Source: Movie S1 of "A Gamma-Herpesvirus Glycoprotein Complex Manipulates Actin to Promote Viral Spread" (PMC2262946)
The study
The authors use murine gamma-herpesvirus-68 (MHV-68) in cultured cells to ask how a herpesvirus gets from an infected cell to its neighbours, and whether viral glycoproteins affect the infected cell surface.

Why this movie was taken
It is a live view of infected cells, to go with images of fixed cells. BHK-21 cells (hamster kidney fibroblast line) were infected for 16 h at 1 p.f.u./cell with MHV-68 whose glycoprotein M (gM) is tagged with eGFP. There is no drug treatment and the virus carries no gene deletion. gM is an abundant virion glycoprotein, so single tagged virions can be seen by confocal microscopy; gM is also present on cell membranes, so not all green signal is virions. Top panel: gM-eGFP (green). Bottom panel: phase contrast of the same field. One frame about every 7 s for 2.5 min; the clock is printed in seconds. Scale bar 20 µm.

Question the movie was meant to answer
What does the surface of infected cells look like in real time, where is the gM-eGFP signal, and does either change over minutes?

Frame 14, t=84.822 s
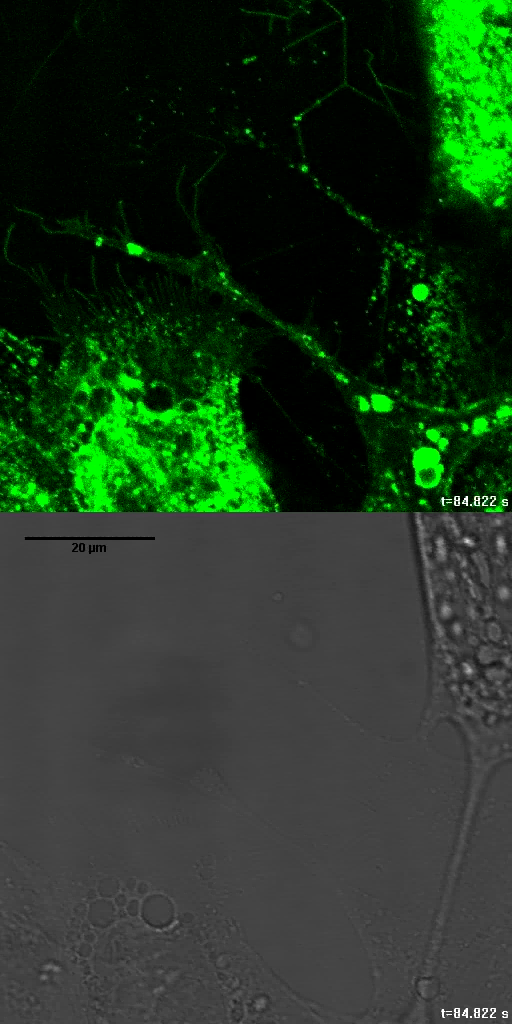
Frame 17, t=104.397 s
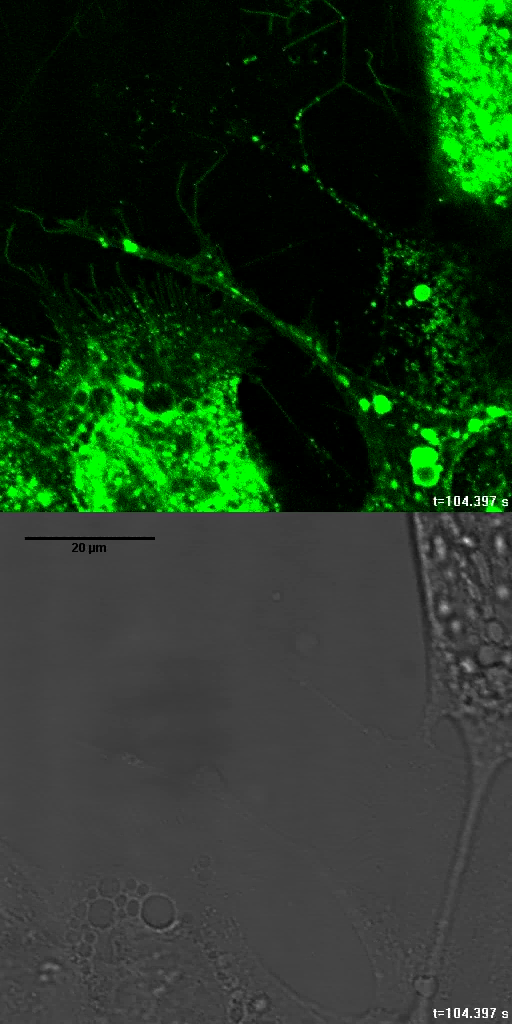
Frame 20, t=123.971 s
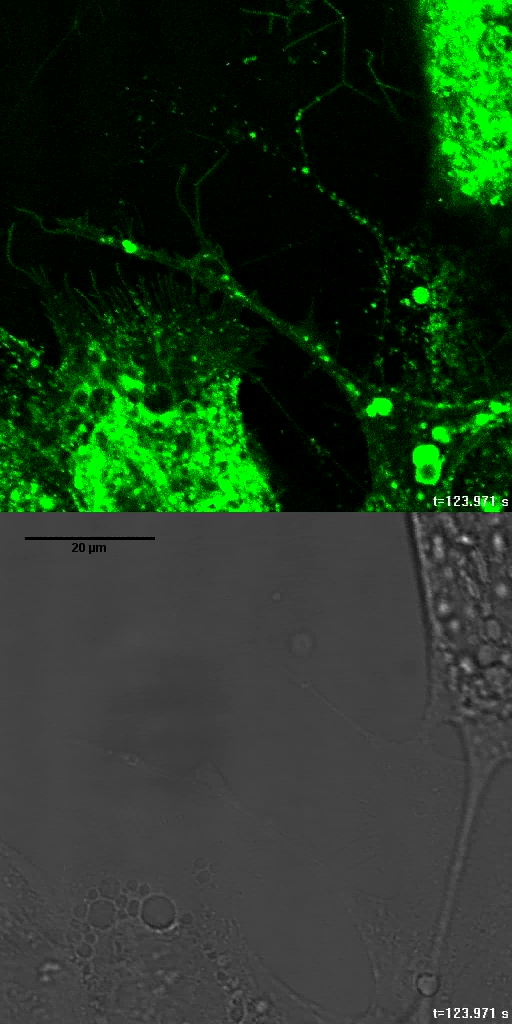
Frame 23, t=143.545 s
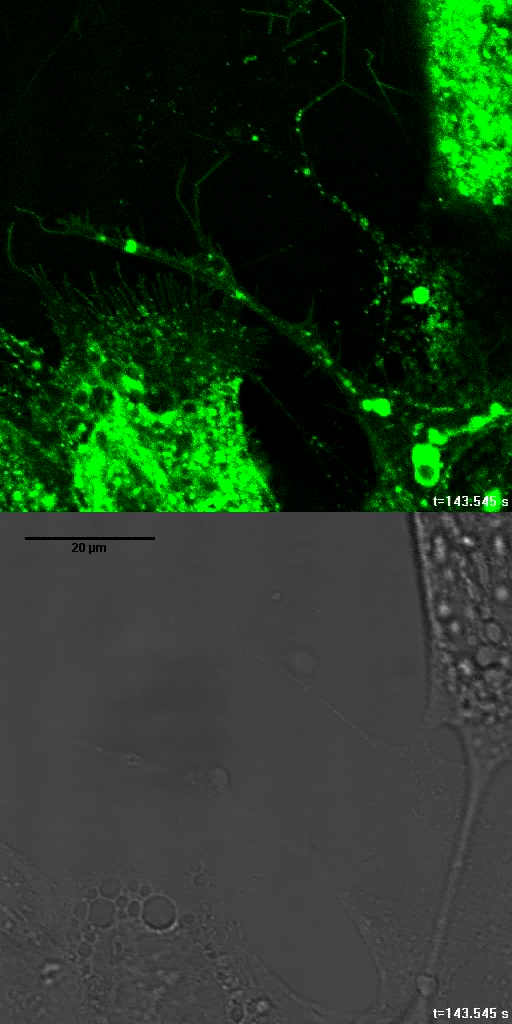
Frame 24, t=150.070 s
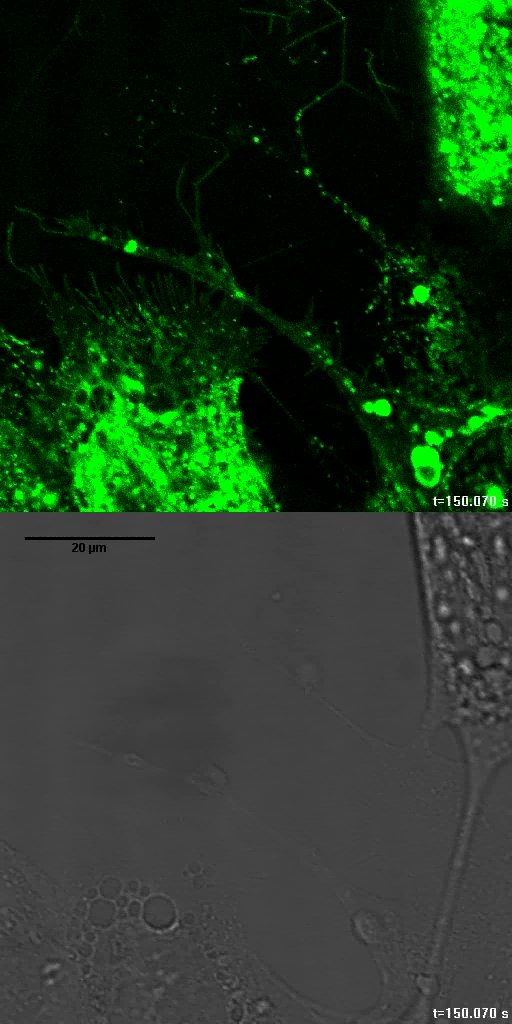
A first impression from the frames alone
Two round swellings arise near the end of the movie after about two minutes without any. Seen: a swelling is clear at the branch point by 137 s and persists, and another appears at the base at 150 s. Neither carries a bright gM body. Both arise within about 20 s, on the same process, after a long quiet period. Known: blebs form in seconds when membrane separates from cortex or pressure rises. Inference: a shared pressure or contractile change within one process could trigger both. If they are blebs on a gM-lined membrane, the missing gM rim suggests dilution, a gM-poor membrane source, or a bleb outside the confocal section.

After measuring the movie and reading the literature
Infected cell's long arm keeps blebbing
The two round swellings late in the movie are real, but a follow-up movie of the same arm of the same cell shows about 35 short-lived bubbles (blebs) coming and going over eight minutes, so the pair looks like part of ongoing blebbing and not like one coordinated event.

What cannot be tested comes first: there is no cortex marker, z-stack, drug or uninfected control, so the cause and mechanism of the swellings are open. All counts on this process come from one cell.

At 16 h of MHV-68 infection a thin process of a BHK-21 cell carries two round swellings by the end of Movie S1, and both are real. The branch body forms from frame 21 and keeps a closed rim to the end. The base body arises within the last 6.5 s interval, 8.5 standard deviations above its own history.

The 'quiet before' is doubtful. Soft bodies appear beside the shaft at frames 11-12 and 15-19, and focus moves steadily, with frond contrast falling from 1.16 to 0.48. The base body overlaps an existing bright gM body. The branch body has a gM rim around a dark lumen in all 7 of frames 18-24, beyond anything in frames 1-17, so gM dilution need not be invoked for it.

Movie S2 shows the same process slightly later. Round bodies inflate, reshape and vanish in place. They occur in 27 of 76 frames at the branch and 39 of 76 on the shaft, with 0 of 76 in each of three empty windows; linking gives about 35 bodies, 26 of them lasting 1-3 frames. This favours ongoing blebbing over debris or focus alone. A gM rim is not general on this evidence: 63 of 88 body-frames rise, but so do 49 of 85 matched bleb-free frames.

One shared trigger is not supported. Two onsets 20 s apart cannot show it, and in S2 branch and shaft do not rise together (r = -0.20, p = 0.20). The same test finds an injected shared part of half a standard deviation but not a quarter, so a weak common drive, or one confined to S1, remains possible.

The paper already calls this membrane highly dynamic in S1 and S2, and pulsatile in S5. Its Figure 2A shows only fluorescence from S2, and I found no mention of blebs. Blebbing is a common viral cytopathic effect, best explained for vaccinia, and bleb growth over tens of seconds is usual. One rounded cell in the gp48-deficient movie also changes large lobes, but its infection state and health are unclear, so it decides nothing about gp48.

What remains is modest: a count of ordinary blebs on one infected process, and a correction of the paired-event reading.

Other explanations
1. One shared pressure or contractile change (about 10%). For: onsets at 130 and 150 s on one process. Against: 2 events cannot test correlation; other bodies appeared earlier; in S2 branch and shaft contrast do not rise together (r = -0.20, shift-null p = 0.20). Power check: adding an injected shared part of 0.5 s.d. or more was detected (p = 0.045, then 0.00), 0.25 was not (p = 0.68). A strong common drive in S2 is unlikely; a weak one, an inverse one, or one in S1 only is not excluded. Adjacent S2 windows B and C anticorrelate (r = -0.54, p = 0.02), perhaps because features cross between them.
2. Focus drift revealing existing bodies (about 5% as whole cause). For: measured drift, early branch outline, gM hole before phase rim. Against: the base body appears in one frame while focus changes smoothly; S2 bodies come and go. It may contribute to the branch timing.
3. Bodies landing from medium (under 5%). For: one out-of-focus body drifts from (300,73) to (306,159) in S1. Against: it stays over 100 px from both sites; S2 bodies change shape and vanish in place.
4. Swelling intracellular vacuole (about 5%). For: base body overlaps a bright gM body; S2 frames 26-29 show a swelling around one. Against: many S2 bodies protrude past the process outline without one.
Dying-cell or light-induced blebbing concerns the cause and is not excluded.

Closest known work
PMC2262946 (opened, source): same cell; states the membrane is highly dynamic and fronds are RhoA-dependent; does not describe blebs in the passages read. PMC5425256 (passages opened), nearest for virus-induced blebbing: vaccinia F11 and RhoC-ROCK, and says contraction and blebbing are common cytopathic effects of many viruses; virus and mechanism differ, and no mechanism is tested here. PMC6249643 (passages opened): live label-free imaging; blebbing in vaccinia, altered membrane dynamics also in HSV and rhinovirus; whole cells. PMC9337749 (passages opened): review of bleb stages, local and global pressure; no virus. PMC3009604 (abstract opening only): KSHV-induced blebbing at entry, not late infection. Left as new: only a count and timing of blebs on one process of one MHV-68-infected cell, and a gM rim on one bleb.

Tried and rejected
S2 frame counts of 29 and 38 in my first draft were miscounted by hand; the script gives 27 and 39. The S2-tuned detector missed the clear S1 branch body and gave only 1 hit in S1, so its S1 zeros are not used. Mean gM over square windows showed no branch change because it averages rim and lumen. Claim that S2 blebs generally have a gM rim: withdrawn after the matched null (63 of 88 against 49 of 85). Inference that adjacent sites compete for pressure: dropped. The shaft spot tracker mostly locked on fixed texture; only its peaks at frames 11-12 and 15-18 are used. Frame 1 has different display brightness (117 against 67) and was excluded from phase statistics.

